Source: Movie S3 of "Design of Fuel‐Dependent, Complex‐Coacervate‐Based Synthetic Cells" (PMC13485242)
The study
The authors make cell-free "synthetic cells", droplets of a short arginine-containing peptide and a polyanion. A carbodiimide fuel (EDC) converts the peptide's C-terminal aspartate to an anhydride, making the peptide more cationic; the anhydride hydrolyses spontaneously. They vary the aromatic residue and its position and examine droplet behaviour.

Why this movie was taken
The text cites it for peptide W5 (Ac-GRGRWD-OH, tryptophan beside the reactive end) with the RNA polyuracil (pU). Standard conditions for this pair appear to be 20 mM peptide, 5 mM pU and 80 mM fuel; the caption does not confirm them for this movie. Single-panel confocal fluorescence; the matching figure uses sulforhodamine B to stain droplets, shown here probably as a false-colour intensity scale (dark blue low, orange-yellow high). The printed clock runs from 04m34s to 25m59s, about 5 s per frame, presumably counted from fuel addition (not stated). Scale bar 10 µm.

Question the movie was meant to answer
How do the number, size, shape and internal appearance of the droplets change over the fuel cycle, and when?

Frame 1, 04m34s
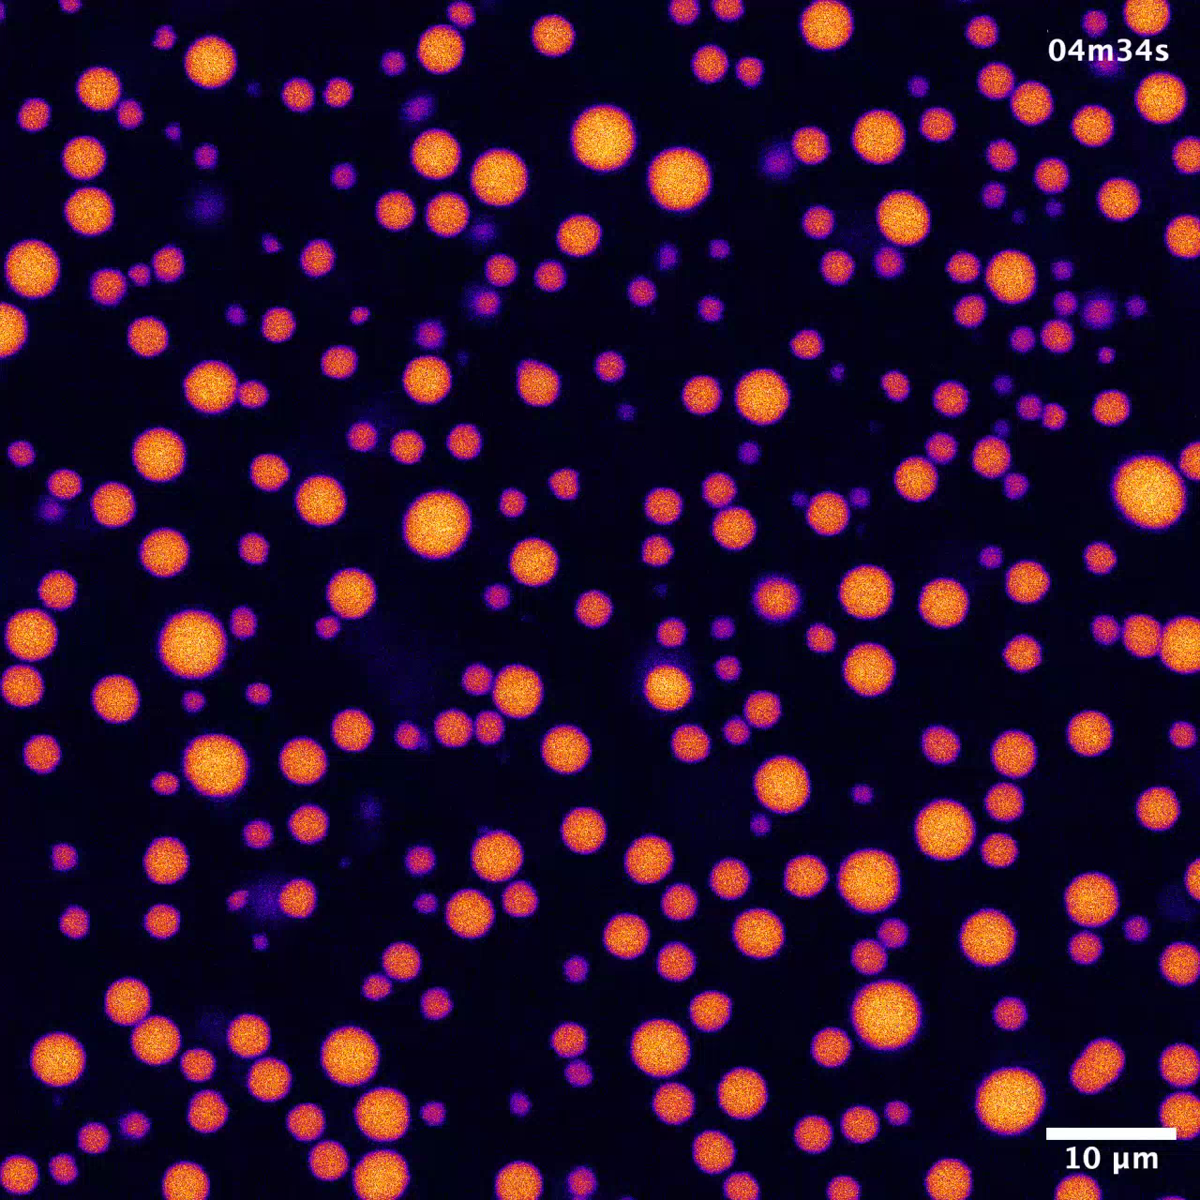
These cell-free droplets are built from a short peptide, W5, and the polyanionic RNA polyuracil. At rest, W5's two arginines are balanced by the two carboxylates of its terminal aspartate, so it should bind RNA weakly. EDC closes those carboxylates into an anhydride, leaving a peptide of about +2 that can bridge RNA phosphates and condense with them into a complex coacervate; tryptophan probably adds stacking and cation–π contacts. Water continually reopens the anhydride, so the droplets should last only while fuel keeps pace with hydrolysis. The movie follows what happens to them as that balance shifts.

At 04m34s the system is well into its assembled state, presumably with activation still outpacing or matching hydrolysis. Well over a hundred droplets, roughly 1 to 6 µm across, concentrate the dye (probably sulforhodamine B) against a nearly dark dilute phase. Their round outlines indicate a liquid shaped by surface tension, and one peanut-shaped pair near the scale bar looks like two droplets caught merging, so coalescence is probably contributing to the size spread. Interiors are even, with no vacuoles visible. Small droplets look dimmer, which may reflect the optical section rather than a different composition.

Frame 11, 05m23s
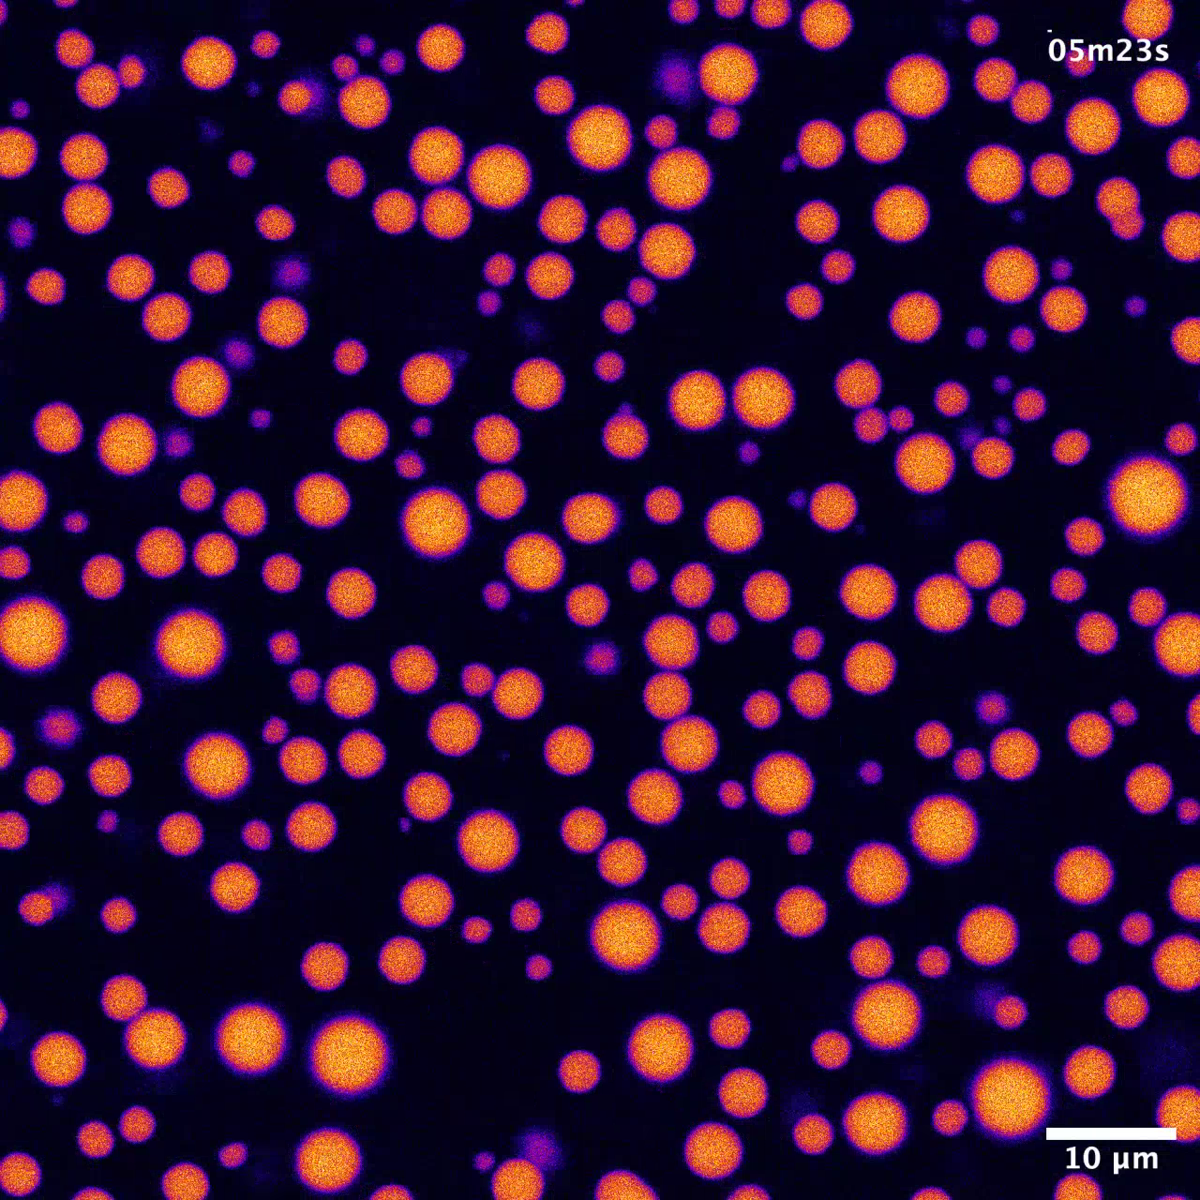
The droplets are coarsening by collision and fusion while remaining in the assembled state. Below the bottom-left cluster's centre, neighbouring droplets merge repeatedly, and one grows from about 4.3 to 6 µm; elongated intermediates round up within one or a few 5 s frames, as expected for a low-viscosity coacervate pulled into a sphere by surface tension. The peanut-shaped pair near the scale bar is replaced by a round droplet, supporting the earlier reading of a merger.

Small, dim droplets become scarcer and mid-sized ones more common. Large droplets barely move, probably because they rest on the glass, while smaller ones wander into contact. Blurred droplets come and go, so settling from above probably also adds material to this plane.

Large droplets that do not visibly fuse keep nearly the same diameter, so growth is mainly stepwise rather than by steady uptake or Ostwald ripening. Interiors stay uniform and the dilute phase dark, with no sign yet that anhydride hydrolysis is outrunning activation.

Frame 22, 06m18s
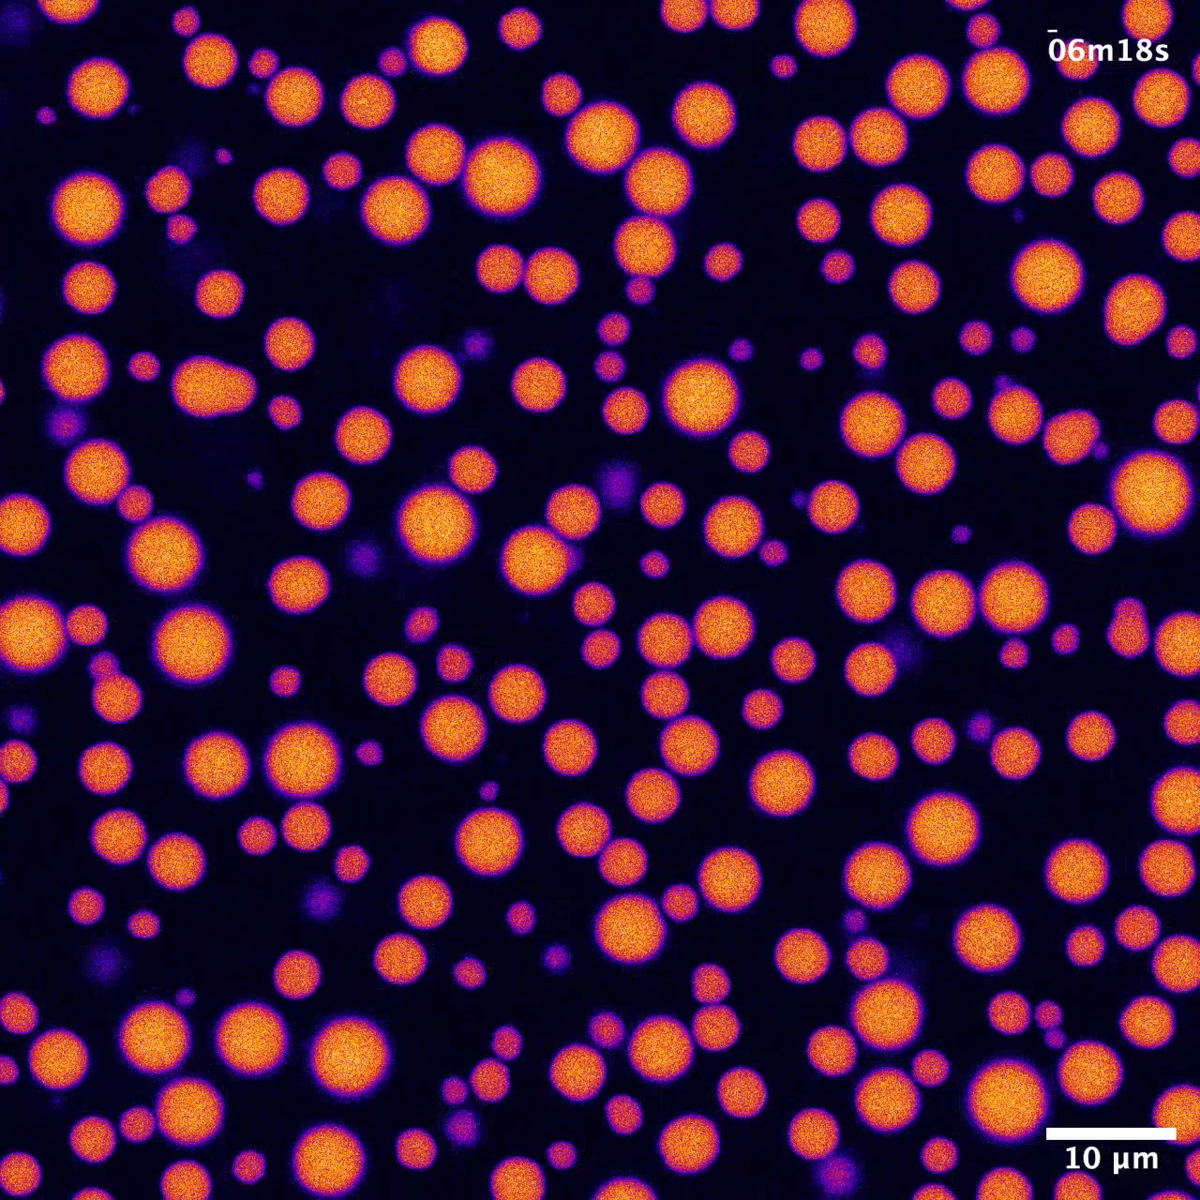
The droplets keep coarsening by fusion, and the condensed state shows no sign of failing. Two neighbours near the centre, about 4.3 and 4.6 µm wide, merge by 05m43s into a sphere of about 5.7 µm. That is what adding their volumes predicts, so fusion redistributes the coacervate. Droplet number falls by about a tenth while the share of this plane they cover still rises slightly, so material is also arriving here rather than being lost to hydrolysis. On the left, several droplets fuse in succession to reach a similar size, and at 06m18s a few elongated or peanut-shaped mergers are still rounding up.

Shape relaxation takes seconds, yet contact alone does not guarantee fusion. Just right of centre, one droplet lies against its larger neighbour from about 05m23s to 06m03s without joining it, then by 06m13s merges instead with two smaller droplets on its other side. The product, about 5.5 µm wide, settles beside the same larger neighbour and still has not joined it at 06m18s. Fusion therefore seems limited by bringing surfaces together and draining the thin film between them, perhaps aided by residual charge repulsion, rather than by slow internal flow.

Some anchored droplets also enlarge slightly without an obvious in-plane partner. Settling droplets probably feed them, though continued peptide uptake cannot be excluded. Interiors remain free of visible vacuoles.

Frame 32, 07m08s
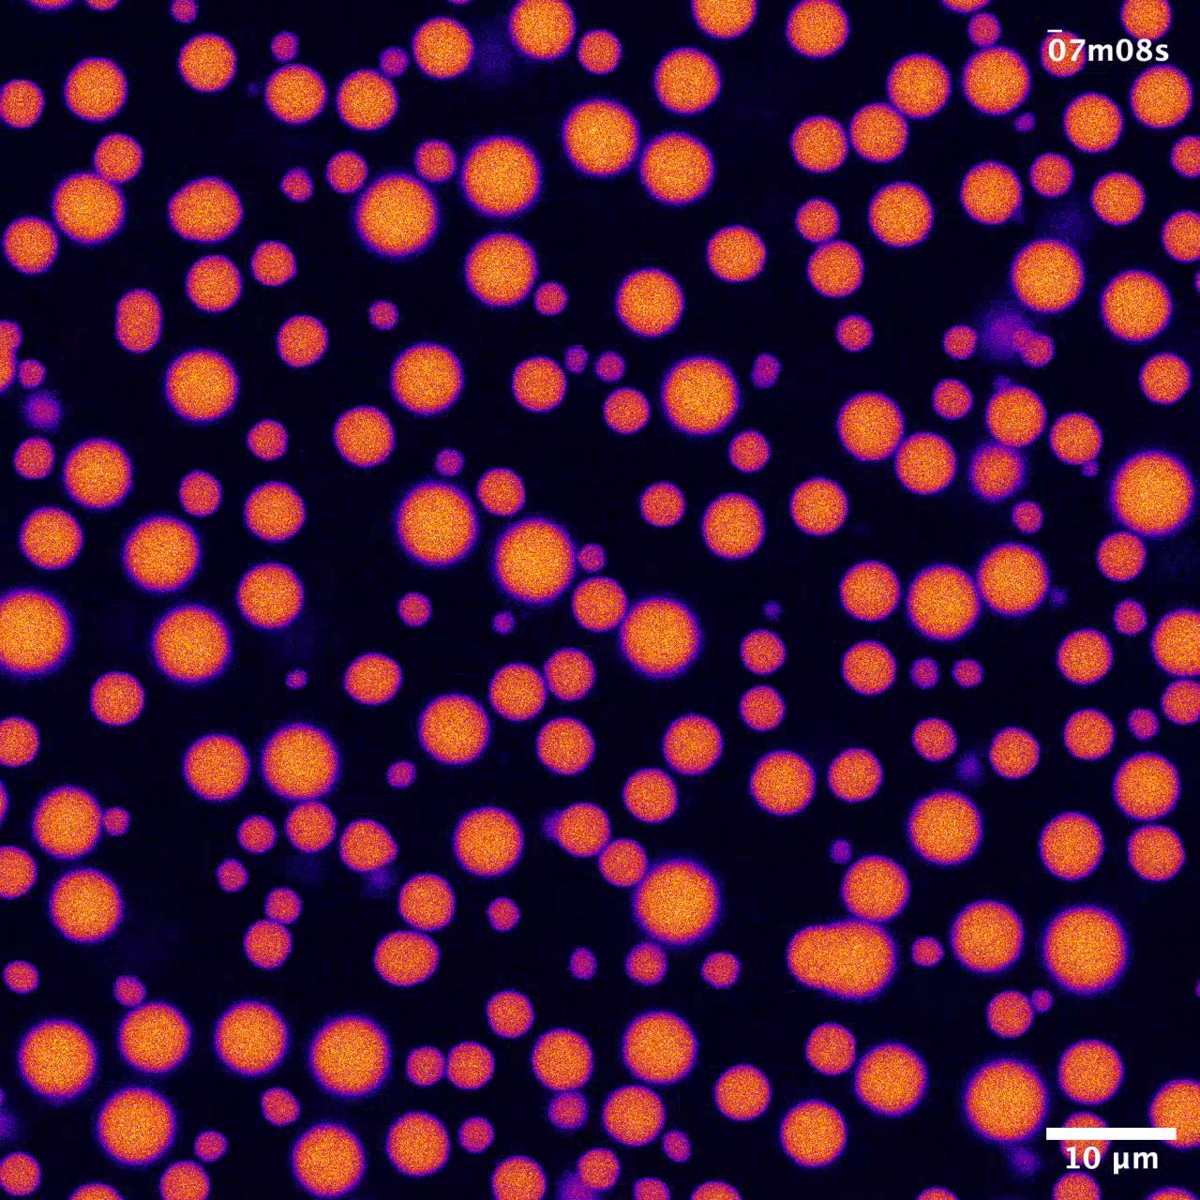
The system remains in its assembled state, and fusion is now producing droplets above 6 µm. Below centre, neighbours of about 5.4 and 4.8 µm are joined at 06m33s and form one sphere of about 6.5 µm by 06m43s, close to the volume sum; a small neighbour that vanishes beside them may account for the slight excess. Near the centre, a cluster of smaller droplets also collapses into a sphere of about 6 µm. Because volume is roughly conserved, there is still no sign of net anhydride loss shrinking the condensed phase.

In the lower right, two droplets sit side by side for at least 5 s before appearing as a joined peanut at 07m08s, and the chain right of centre has still not fused. Both support slow film drainage, or residual repulsion, as the barrier.

Small droplets keep appearing alongside blurred ones, probably arriving from above and partly offsetting losses to fusion. Interiors stay uniform, without visible vacuoles.

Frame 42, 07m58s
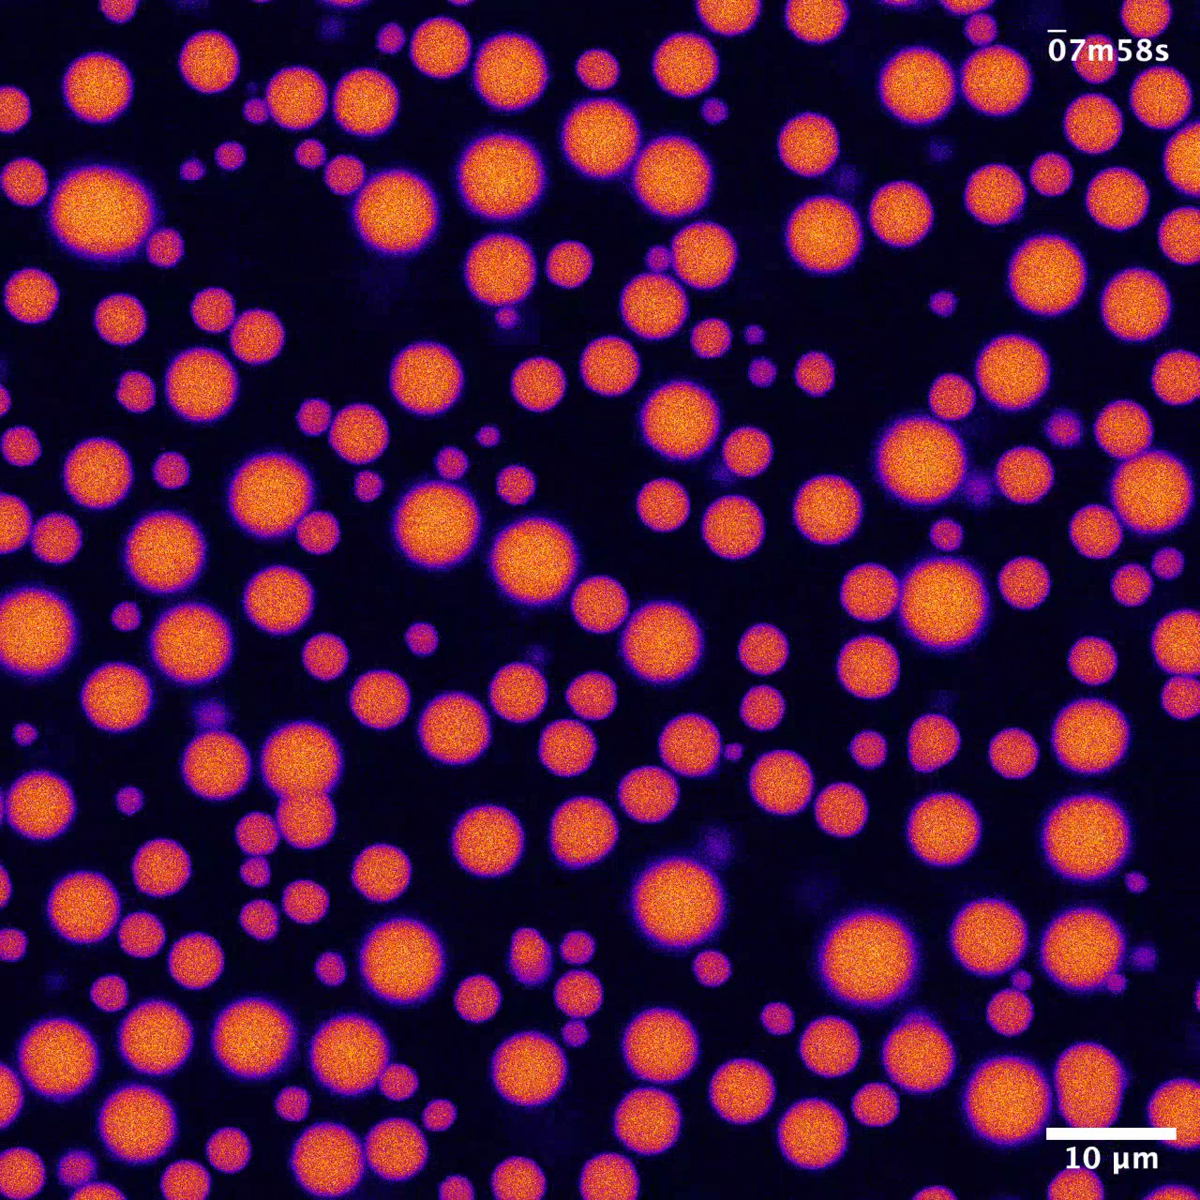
Fusion is still driving the droplets' coarsening, now pushing the largest past 7 µm, with no sign that the condensed phase is dissolving. The lower-right peanut rounds up within about 10 s, joins a neighbour by 07m33s, and is a sphere about 7.5 µm wide at 07m58s. In the chain right of centre, two droplets of about 5.6 µm finally merge by 07m18s into one of nearly 7 µm, close to their summed volume, while the smaller third stays pressed against the product. The lasting contacts were therefore delayed rather than stable, which fits slow, chance rupture of the intervening film.

At upper left, two droplets sit side by side from about 07m33s to at least 07m48s, then appear as a single oval at 07m58s. Waiting for the film to break again takes longer than reshaping.

Several large droplets without visible partners barely change in size, and interiors remain even. Activation probably still keeps pace with anhydride hydrolysis, or a large enough anhydride pool remains.

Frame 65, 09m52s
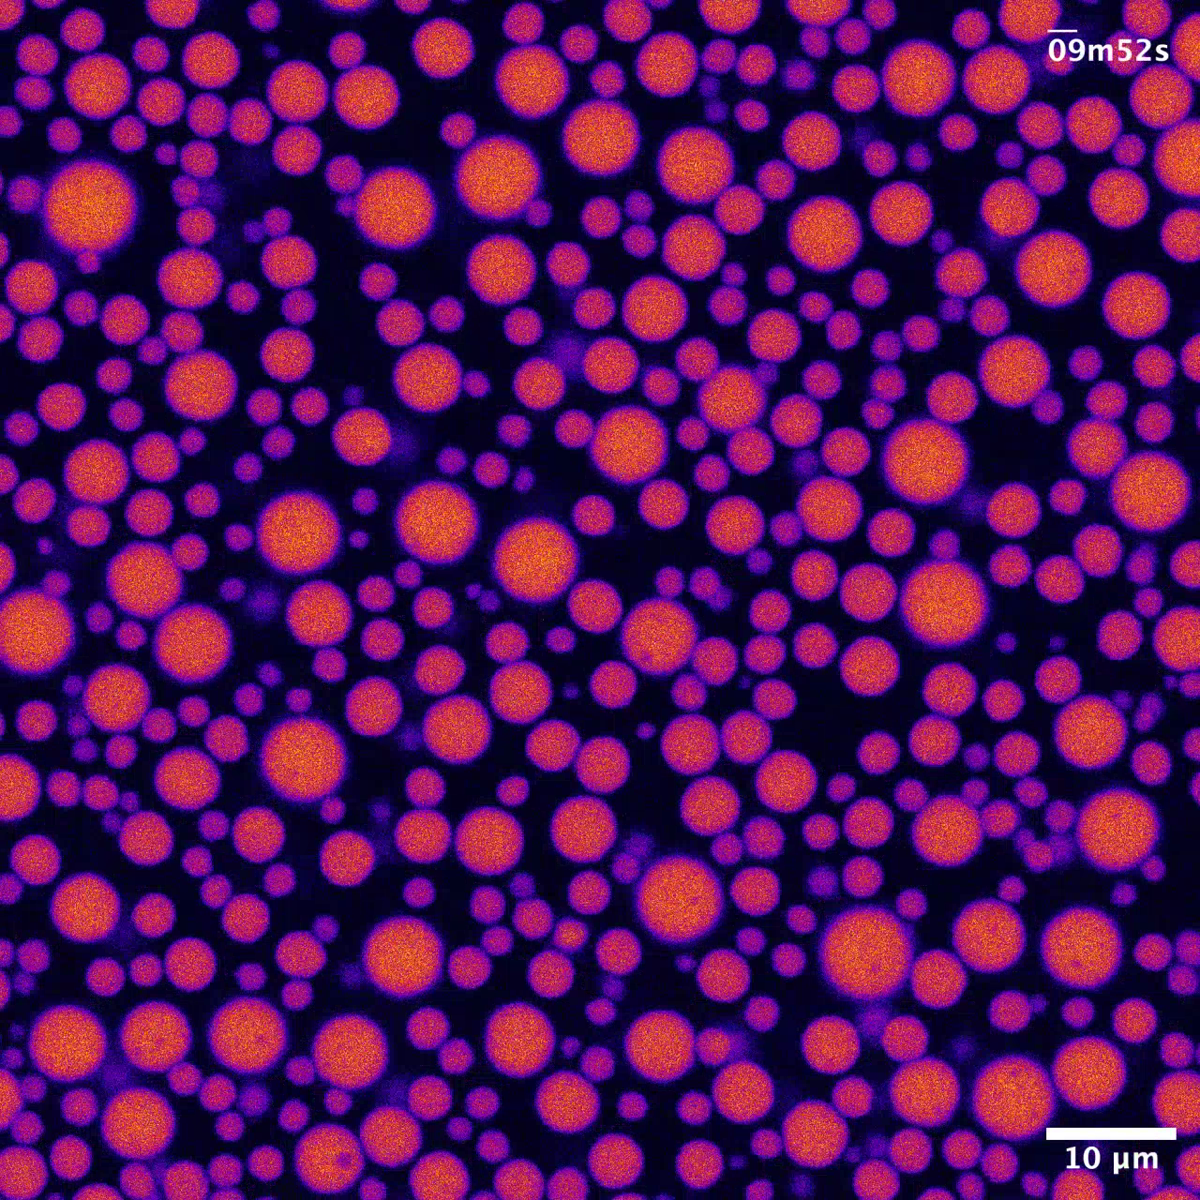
The droplet population has changed course: small droplets now accumulate faster than fusion removes them, and the first vacuoles appear. Droplet number in this plane roughly doubles, from just over 200 to about 430, most newcomers being 1 to 3.5 µm wide. Blurred droplets keep coming into focus, so settling probably supplies many, though new condensation cannot be excluded. The touching pair at lower left still fuses by 08m18s, but elongated mergers caught rounding up then become roughly three to four times rarer among droplets above 2.8 µm, and many close neighbours stay separate. Loss of cationic anhydride may leave RNA-rich, negatively charged surfaces that repel one another. In a related fuelled peptide with polyuracil, fusion also wanes before vacuoles form (PMC7560875).

The largest droplets do not yet shrink appreciably: those that stay put and do not fuse keep their diameter to within about 2%. Their dye signal weakens by roughly 13%, but only slightly faster than in the preceding minutes, so bleaching or redistribution of dye could explain it as well as early peptide loss.

By 09m52s, small dark spots mark a few larger droplets, clearest near the bottom edge, left of centre. These are probably early vacuoles: dilute pockets forming where deactivated peptide no longer holds the RNA together, faster than material can escape through the surface. They, rather than shrinkage, are the first clear sign that hydrolysis may be overtaking activation.

